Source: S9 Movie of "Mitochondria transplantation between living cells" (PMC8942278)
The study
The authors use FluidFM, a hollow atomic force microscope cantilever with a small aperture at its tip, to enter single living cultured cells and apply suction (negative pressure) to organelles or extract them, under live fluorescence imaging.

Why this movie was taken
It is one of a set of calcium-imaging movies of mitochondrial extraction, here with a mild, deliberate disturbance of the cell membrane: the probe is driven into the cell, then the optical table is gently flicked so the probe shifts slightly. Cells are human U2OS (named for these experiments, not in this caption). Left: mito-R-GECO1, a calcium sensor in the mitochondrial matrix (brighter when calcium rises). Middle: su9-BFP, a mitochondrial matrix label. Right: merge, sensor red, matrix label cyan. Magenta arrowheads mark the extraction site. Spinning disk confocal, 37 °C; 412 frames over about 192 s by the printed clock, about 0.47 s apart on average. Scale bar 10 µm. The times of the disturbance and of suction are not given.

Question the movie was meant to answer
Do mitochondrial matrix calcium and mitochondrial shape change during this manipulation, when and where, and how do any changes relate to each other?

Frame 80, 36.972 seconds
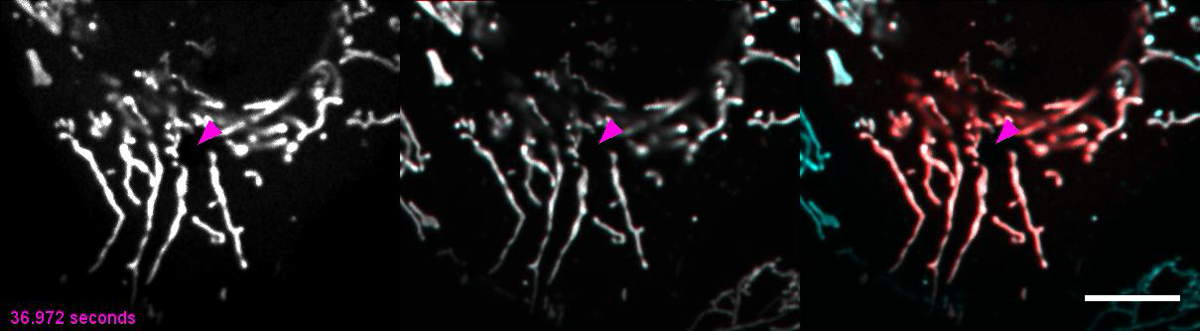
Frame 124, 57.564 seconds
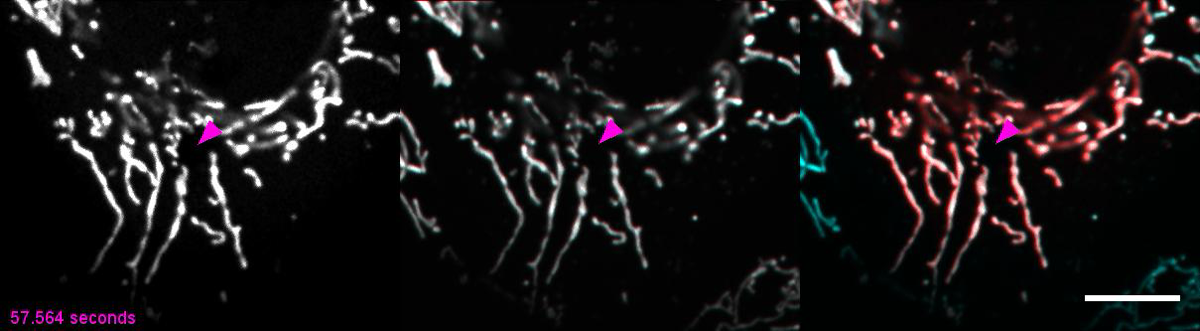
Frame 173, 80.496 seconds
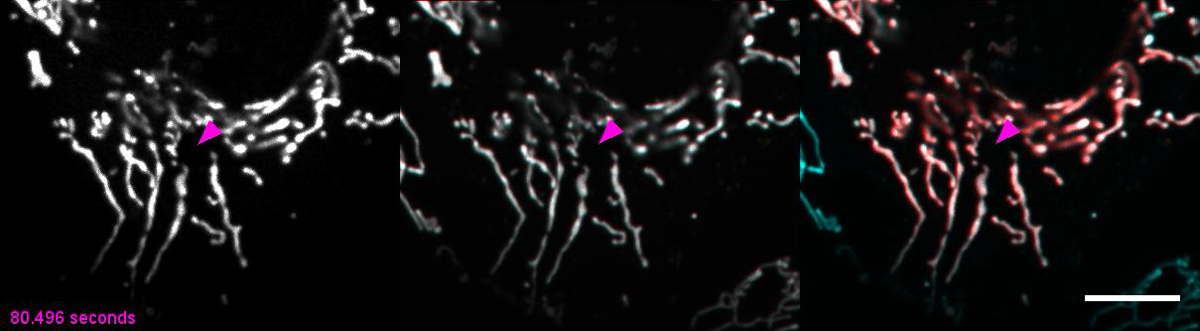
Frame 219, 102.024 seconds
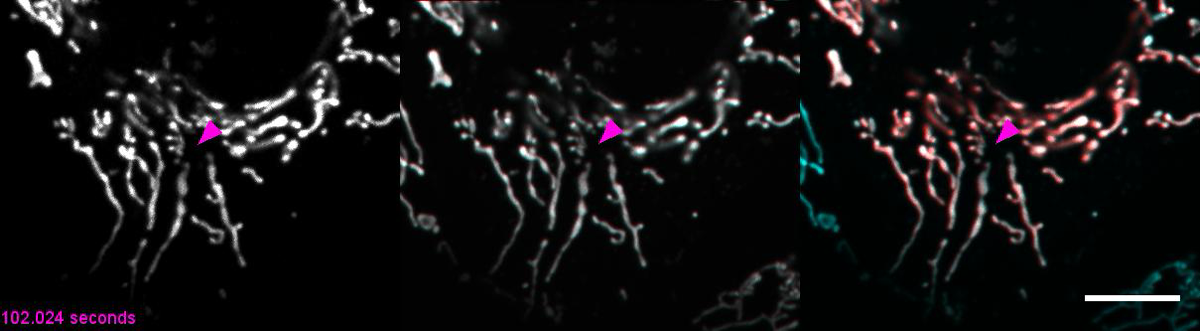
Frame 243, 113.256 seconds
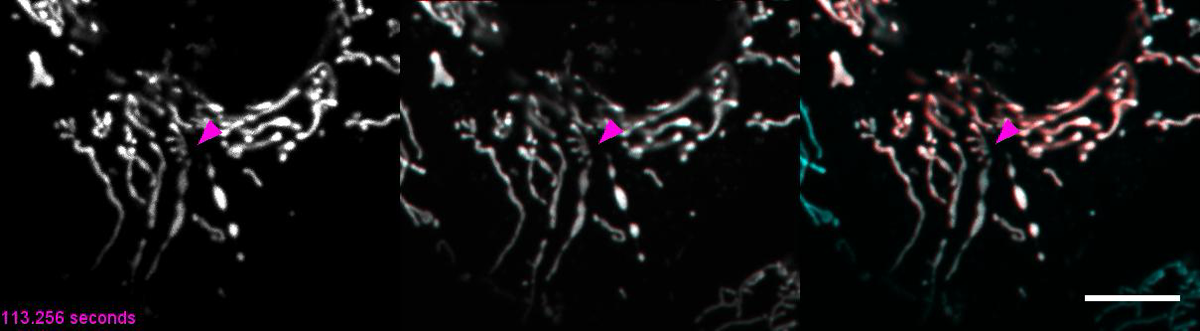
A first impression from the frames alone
Pearls form where the tubule carried side branches. Seen: before collapse the far-side tubule has two lateral features, the dynamic side process partway along and a short stub farther out. After pearling (about 103.5-110 s), the largest pearl is centred close to the base of the dynamic process and the next distal pearl lies on the old stub position, within about a pearl radius in the close-ups; the small proximal pearl has no obvious branch. The notes say the stub was absorbed but do not relate pearl positions to branches. Inference: branch points may act as nodes where matrix and membrane collect under tension, because they are locally wider, are held by motors or contact sites, or contain excess membrane. Pearl spacing would then be set by prior architecture rather than by a purely random instability. Only one tubule shows it, so chance is possible.

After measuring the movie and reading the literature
Two mitochondrial pearls formed at former side branches
When one pulled mitochondrial tubule broke up into four pearls, two of them lay where it had side branches, but only one clearly grew from its branch, pearls also formed where there were no branches, and a possible branch in another cell ended up in a gap, so chance is not ruled out.

What went against the idea comes first. The test it needs, many branched tubules scored blind against random positions, cannot be run here: this movie has one such tubule. The only other branch-like feature found, a small lateral bud on the pulled S10 tubule, ended in a gap 2.0-2.2 um from the nearest main pearls, farther than 95% or more of random points, though it may be a separate fragment. No opened movie repeats the finding (0 of 5).

The observation itself stands. A tubule near the FluidFM probe carried a thin process that extended and curled, and an older distal stub. At about frames 222-228 it broke into pearls. On the straightened tubule the process joined near 5.4 um and the stub near 8.6-8.7 um; final pearls lay at 2.3, 4.95, 8.74 and 11.7 um. The stub pearl is on the stub base within error; the largest pearl is 0.45 um from the process base, within its half-length.

The two cases differ. The stub shortened to a wedge and a pearl grew from it. The large pearl began as a swelling about 1.2 um nearer the probe, then became two sub-pearls that fused with the process at their seam; that is not nucleation at a branch. The other two pearls had no branch. Random points would do as well with P = 0.09; the lower value, 0.014, depends on a pearl centre chosen afterwards.

Unbranched tubules in S7 and S6 also pearl. I tested whether the matrix profile just before collapse predicts pearl positions. It does in 2 of 4 tubules (this one r = 0.67; S7 about 0.7), weakly in the neighbour (0.30) and not in S10 (0.15-0.32 at first, negative against settled pearls). In this tubule the match to early pearls fades further back in time, so it may be the instability already starting. Prior unevenness is thus a possible bias, not a rule. Mechanism (absorbed membrane, junction curvature, anchors) is untested.

The source paper shows this tubule, branches and pearls included, in S6A Fig, for its calcium trace; the passages, S1 Text opening and Figs 2, S5 and S6 examined do not comment on pearl placement. The nearest known result is tension-driven bulging at three-way junctions of plasma-membrane tubes (PMC11900186). What remains new is one mitochondrial stub becoming a pearl.

Verdict: observation confirmed in one tubule; interpretation partly supported, for 1 of 2 branches; chance is a serious rival.

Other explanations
1. Chance alignment (about 35%). For: four pearls on about 11 um; random median distance 0.71 um; P = 0.09; the large pearl formed by merger across the branch, not by nucleation there; S10 goes the other way. Against: continuous stub-to-pearl change.
2. Branch points as preferred nodes under tension, the first reader's inference (about 15%). For: the stub; tension-driven bulging at junctions of plasma-membrane tubes (PMC11900186). Against: 2 of 4 pearls here without a branch; process base at a seam; S10 bud at 11.1-11.3 um, 2.0-2.2 um from the nearest main pearls at 8.85 and 13.33 um, farther than 95% or more of random points (P = 0.001-0.046), and left as a small dot in the gap. Whether that bud was continuous with the tubule is unresolved.
3. External anchor (ER contact, motor) holding both branch and pearl (about 3%). Needs an ER or microtubule marker; cannot be run.
4. Separate overlying mitochondria taken for branches (about 2%). Against: the stub shortens continuously into the tubule. Less certain for the process bead. Needs an outer-membrane label; cannot be run.
5. Imaging artefact: drift, clipping or repeated frames do not explain the positions.

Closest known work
PMC11900186 (opened), Zucker et al. 2025: nearest known. Raised tension makes bulges mainly at three-way junctions of branched membrane tubes (over 80% in hypotonic cells); bulges on arms tend to migrate to junctions. Same: tension, branched tube, bulge at a junction. Differs: single plasma-membrane nanotubes. Left as new: one double-membrane mitochondrial stub turning into a pearl (1 of 2 branches, 1 tubule).
PMC13627768 (opened by keyword), review of mitochondrial pearling: Rayleigh-Plateau-type instability, nucleoid spacing, heterogeneous inner-membrane support, mechanical force as a trigger. The passages found give no branch-point rule.
PMC8942278 (opened), the source: displays the case in S6A Fig without remark.
PMC7478960 (not opened, abstract): KIF5B-driven dynamic tubulation at ER contacts, an ordinary reading of the extending process.
PMC10998583 (not opened, abstract): tensile force drives thin-tubule fission; not pearl placement.

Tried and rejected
First script failed on a missing module. Profile correlation for A frames 1-20 (r = 0.54; 0.72 against frame 259) is not used, because the tubule moved at about frame 30 and the axis does not fit it before then. Whether branch matrix accounts for pearl mass was dropped: boxes include background and neighbours, and pearls are clipped. S7 was scaled by per-frame mean because it dims strongly. The claim in my first draft that prior thickness predicts pearls better than branches was withdrawn after the S10 test: it holds in 2 of 4 tubules. S4 not scored. Literature searches covered titles and abstracts of open papers only and found nothing linking mitochondrial pearl positions to branches.

